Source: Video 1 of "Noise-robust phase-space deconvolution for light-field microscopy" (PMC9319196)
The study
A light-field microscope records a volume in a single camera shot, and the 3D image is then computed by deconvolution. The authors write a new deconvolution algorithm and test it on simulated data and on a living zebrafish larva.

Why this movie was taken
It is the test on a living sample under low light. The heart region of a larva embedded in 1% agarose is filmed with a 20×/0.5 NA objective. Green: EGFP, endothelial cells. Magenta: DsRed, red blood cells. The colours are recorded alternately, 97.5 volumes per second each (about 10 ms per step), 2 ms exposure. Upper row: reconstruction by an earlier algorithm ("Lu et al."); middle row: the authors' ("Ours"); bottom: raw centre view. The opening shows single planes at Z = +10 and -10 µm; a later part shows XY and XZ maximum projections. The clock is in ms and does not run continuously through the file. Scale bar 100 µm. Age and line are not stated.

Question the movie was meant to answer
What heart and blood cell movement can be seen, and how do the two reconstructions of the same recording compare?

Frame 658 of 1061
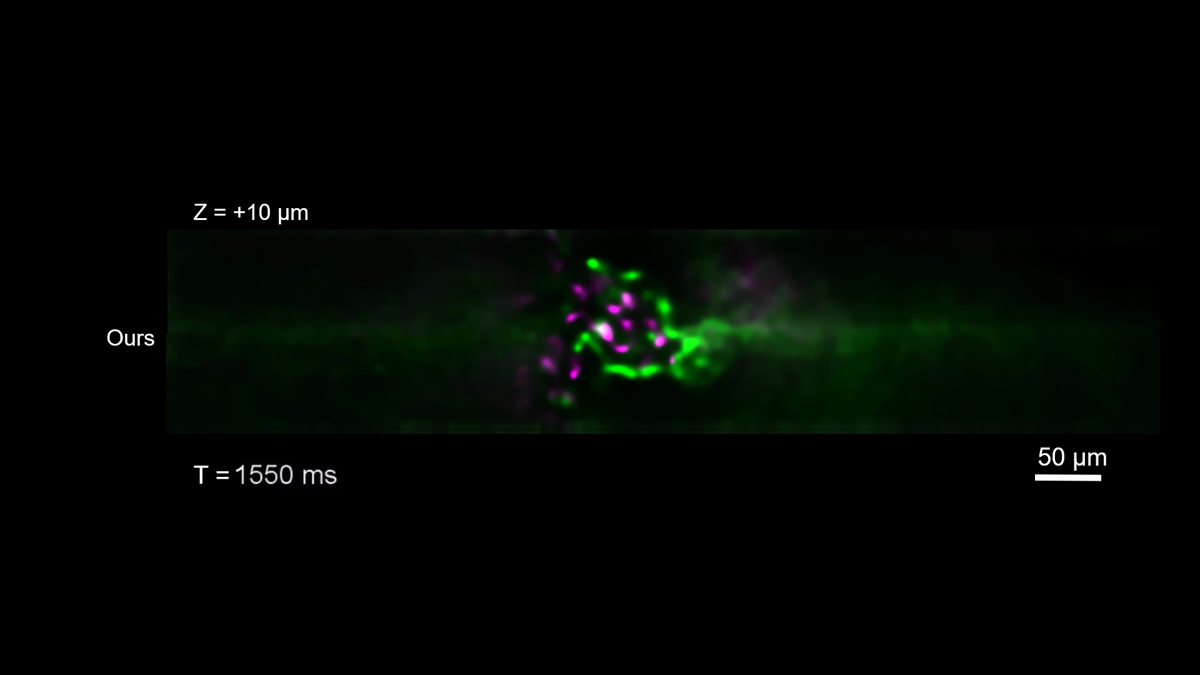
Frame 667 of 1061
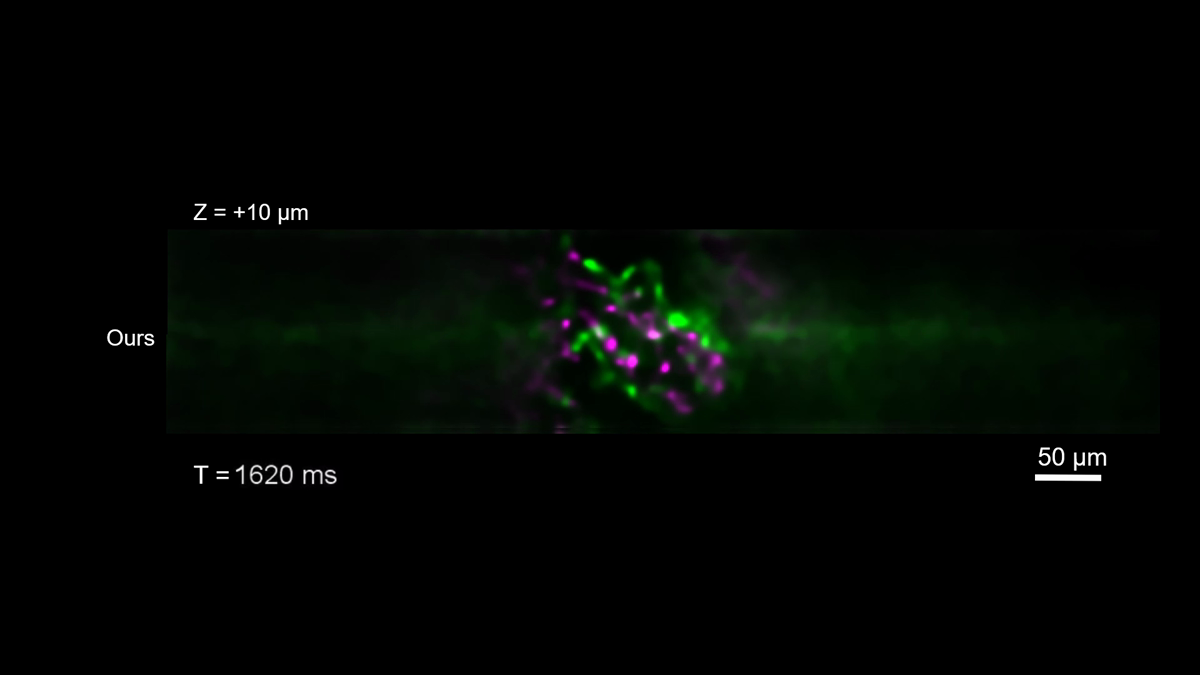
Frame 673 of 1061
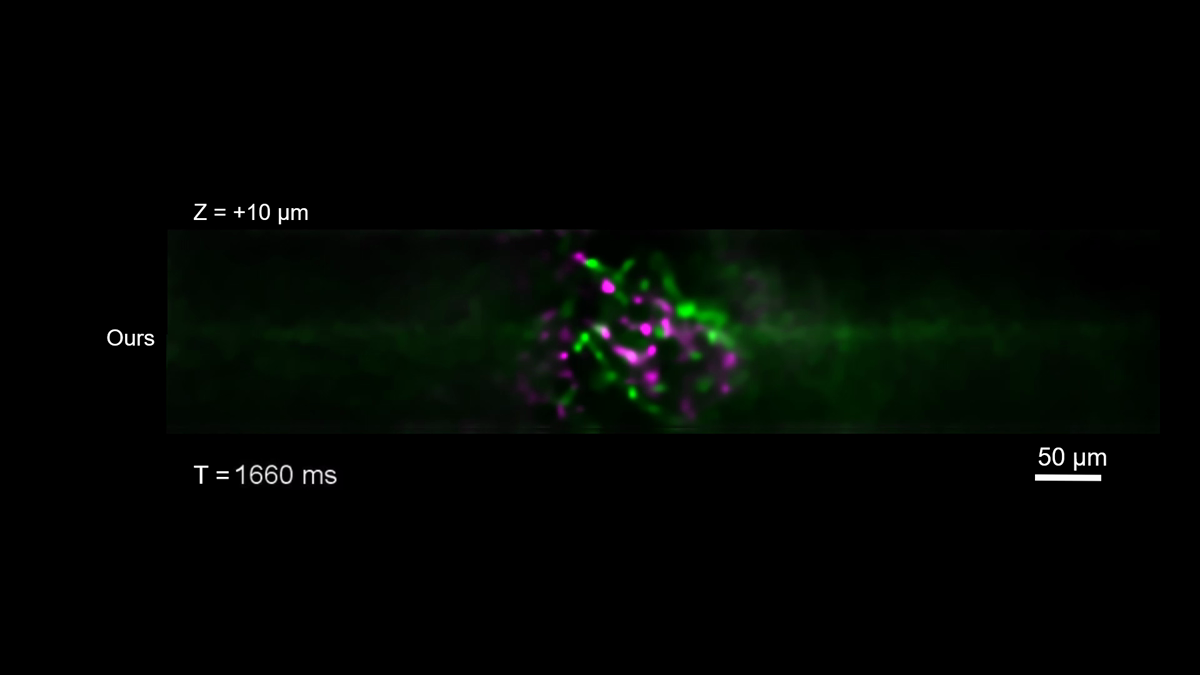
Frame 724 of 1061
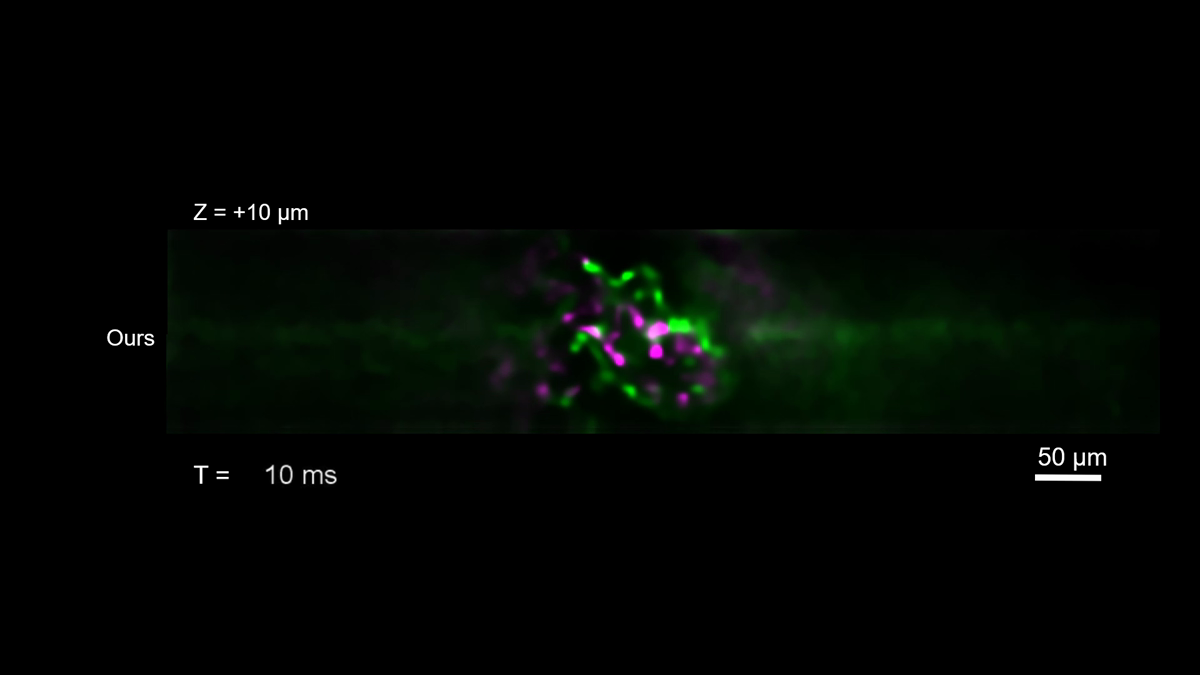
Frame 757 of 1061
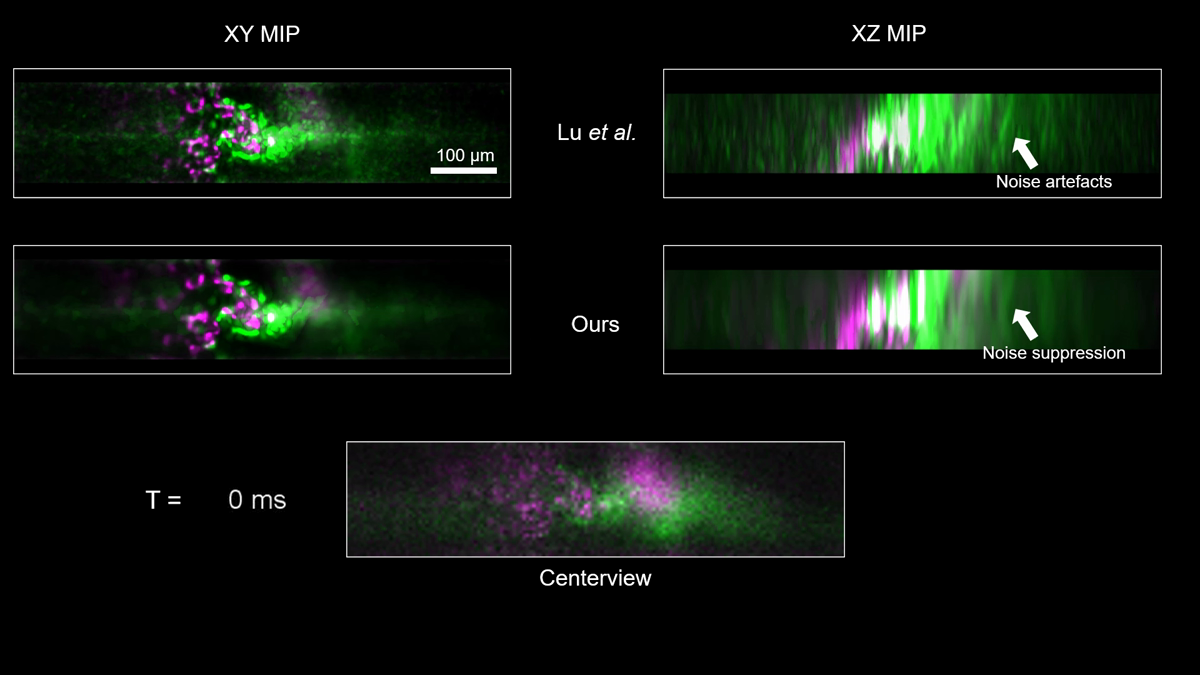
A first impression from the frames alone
The probable atrium lengthens at its pool-facing end while the pool fades: possible pull by the emptying ventricle. Seen: after the lobe has opened, the red-cell front and the capping endocardium move toward the pool (notes: about 10 µm from 1620 to 1660 ms, another 15 µm or so by 1760 ms), while the inflow-side wall hardly moves and the pool's DsRed thins. Known: in vertebrate hearts ventricular contraction can draw the atrioventricular plane toward the ventricle and help fill the atrium. Inference: part of late atrial filling may be suction from this shift, not only venous pressure pushing blood in. Passive distension of the far wall would look similar.

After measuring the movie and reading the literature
Atrium stretches toward the ventricle as it empties
In 4 of 4 fully measured heartbeats of one zebrafish larva, the presumed atrium lengthens by some 25-30 micrometres toward the presumed ventricle while that chamber empties and the atrium's inflow end stays put; whether the ventricle pulls it or incoming blood pushes it was not tested and cannot be told from this film.

First, what could not be tested: nothing here measures force. There is no pressure reading, no stopped ventricle, no muscle marker and no second movie. The proposed pull therefore stays open, and the one indirect check I could make, whether the junction moves faster in beats where the ventricle empties faster, found no relation (r -0.06, four beats).

The movement itself is real. A fish heart has one atrium feeding one ventricle. The lobe filling with sharp red cells and the hazy pool beside it brighten in alternation every 383 ms or so, so I read them as atrium and ventricle. As the pool fades, the far end of the lobe travels away from the inflow. The gap between them moves about 25 µm in 4 of 4 measured beats. That measure is partly an effect of blur, but the endothelial edge at Z=-10 moves 28-32 µm in the same 4 of 4 beats while the inflow wall holds still (SD under 0.8 µm); at Z=+10 the same tracker followed a streak that moved only 12 µm. In the named beat, streaks shift more the farther they lie from the inflow, up to roughly 38 µm. This is stretching, not drift.

Timing qualifies the story. The lobe's red minimum comes before the pool starts fading in 16 of 16 fits, though the lead varies from 3 to 54 ms with the region chosen. Filling thus starts no later than emptying. But only 10-24% of the lobe's red gain is in place by then, and the gap's steady advance starts 35-46 ms afterwards. The lobe widens as well as lengthens. Red signal in the two chambers mirrors, and the total varies by under 5%, against up to 23% if the halves are shifted in time. Backflow is unlikely, since red streaks run away from the inflow.

A junction drawn into vacated space would look like this. So would a soft bag filled from the veins and bulging where room is made; early entry, widening and the delayed shift lean slightly that way.

The source paper says only 'engine-like', and Fig. 7 compares noise. Mirror-image chamber changes are known in zebrafish embryos, suction from the atrial inlet is stated for early medaka, and piston-like filling is established in humans. What may be new is the fixed inflow end, graded stretch and delay, in one larva.

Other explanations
1. Passive distension by venous inflow and atrial relaxation, the ventricle merely making room (about 0.5 as main driver). For: early entry at the mouth, widening with lengthening, late junction shift, no covariation of speeds. Against: nothing decisive.
2. Whole-heart translation or drift (<0.05). Against: inflow endothelium SD 0.4-0.7 µm in 8 of 8 beat-planes and graded displacement.
3. Blur illusion: the gap slides because one side brightens and the other dims (about 0.05 as full explanation; a real part of the gap measure). Against: endothelial edge moves about 30 µm at Z=-10 in 4 of 4; the same fan shows in both algorithms, which share one recording.
4. Out-of-plane rotation or change of streak in a slice (about 0.2 as a part). For: poor axial resolution, admitted by the paper; the tracker gave 12 µm at +10 and 30 µm at -10. Against: the raw view, which has no slicing, shows the shift too.
5. Backflow from pool to lobe explaining mirrored DsRed (about 0.05). Against: red streaks in the lobe run away from the inflow and a dark gap persists.

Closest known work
NEAREST: PMC6826023 (passages opened), 48 hpf zebrafish, light-sheet: 'expected mirror-image contraction and relaxation patterns of the atrium and ventricle' and chamber volume curves. Same: reciprocal chambers. Left as new here: the fixed inflow end, the graded stretch and junction shift, and its delay after emptying starts.
PMC7380006 (passages opened), human MRI: descent of the closed atrioventricular plane draws blood into the atria, inflow lagging ejection. Same proposed mechanism; adult four-chambered heart.
PMC7677892 (passages opened), human heart model: pericardium increases atrioventricular plane displacement fourfold.
PMC11346936 (passages opened), medaka 3-14 dpf: at 3 dpf ventricular systole exerts suction drawing blood 'directly from the atrial inlet'. Closest fish claim of suction; from flow in the tubular stage, no wall tracking.
PMC3751826 (passages opened), zebrafish flow model: AV canal 'oscillates moderately'; no link to atrial filling in passages read.
PMC8284633 (passages opened) and PMC9203006 (passages opened), zebrafish: ventricular motion and flow; atrial filling not analysed in passages read.
PMC5330030 (not opened, search text only): human AV plane gives 60-80% of ventricular stroke volume.

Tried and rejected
Green outer edge by steepest gradient or threshold: jumped between haze and wall, so its onsets (63-79 ms after the pool) are not relied on. Path tracker at Z=+10: only 12 µm, against 30 µm at -10. Cross-correlating edge speed with pool fading: contaminated by jumps. Broken-stick lobe onset failed in 3 of 4 beats; replaced by the lobe minimum and box timings, whose lead over the pool varies from 3 to 54 ms with the mask, so an exact lead is not claimed. Beat-to-beat matching of gap speed and fade speed: none (r -0.06, n=4). Cap ahead of red cells or behind: threshold-dependent, cannot separate pull from push. The first beat, cut by the clip start, was not timed. Ten searches, titles and abstracts only, found no larval zebrafish paper tracking this shift against atrial filling; not proof of absence.

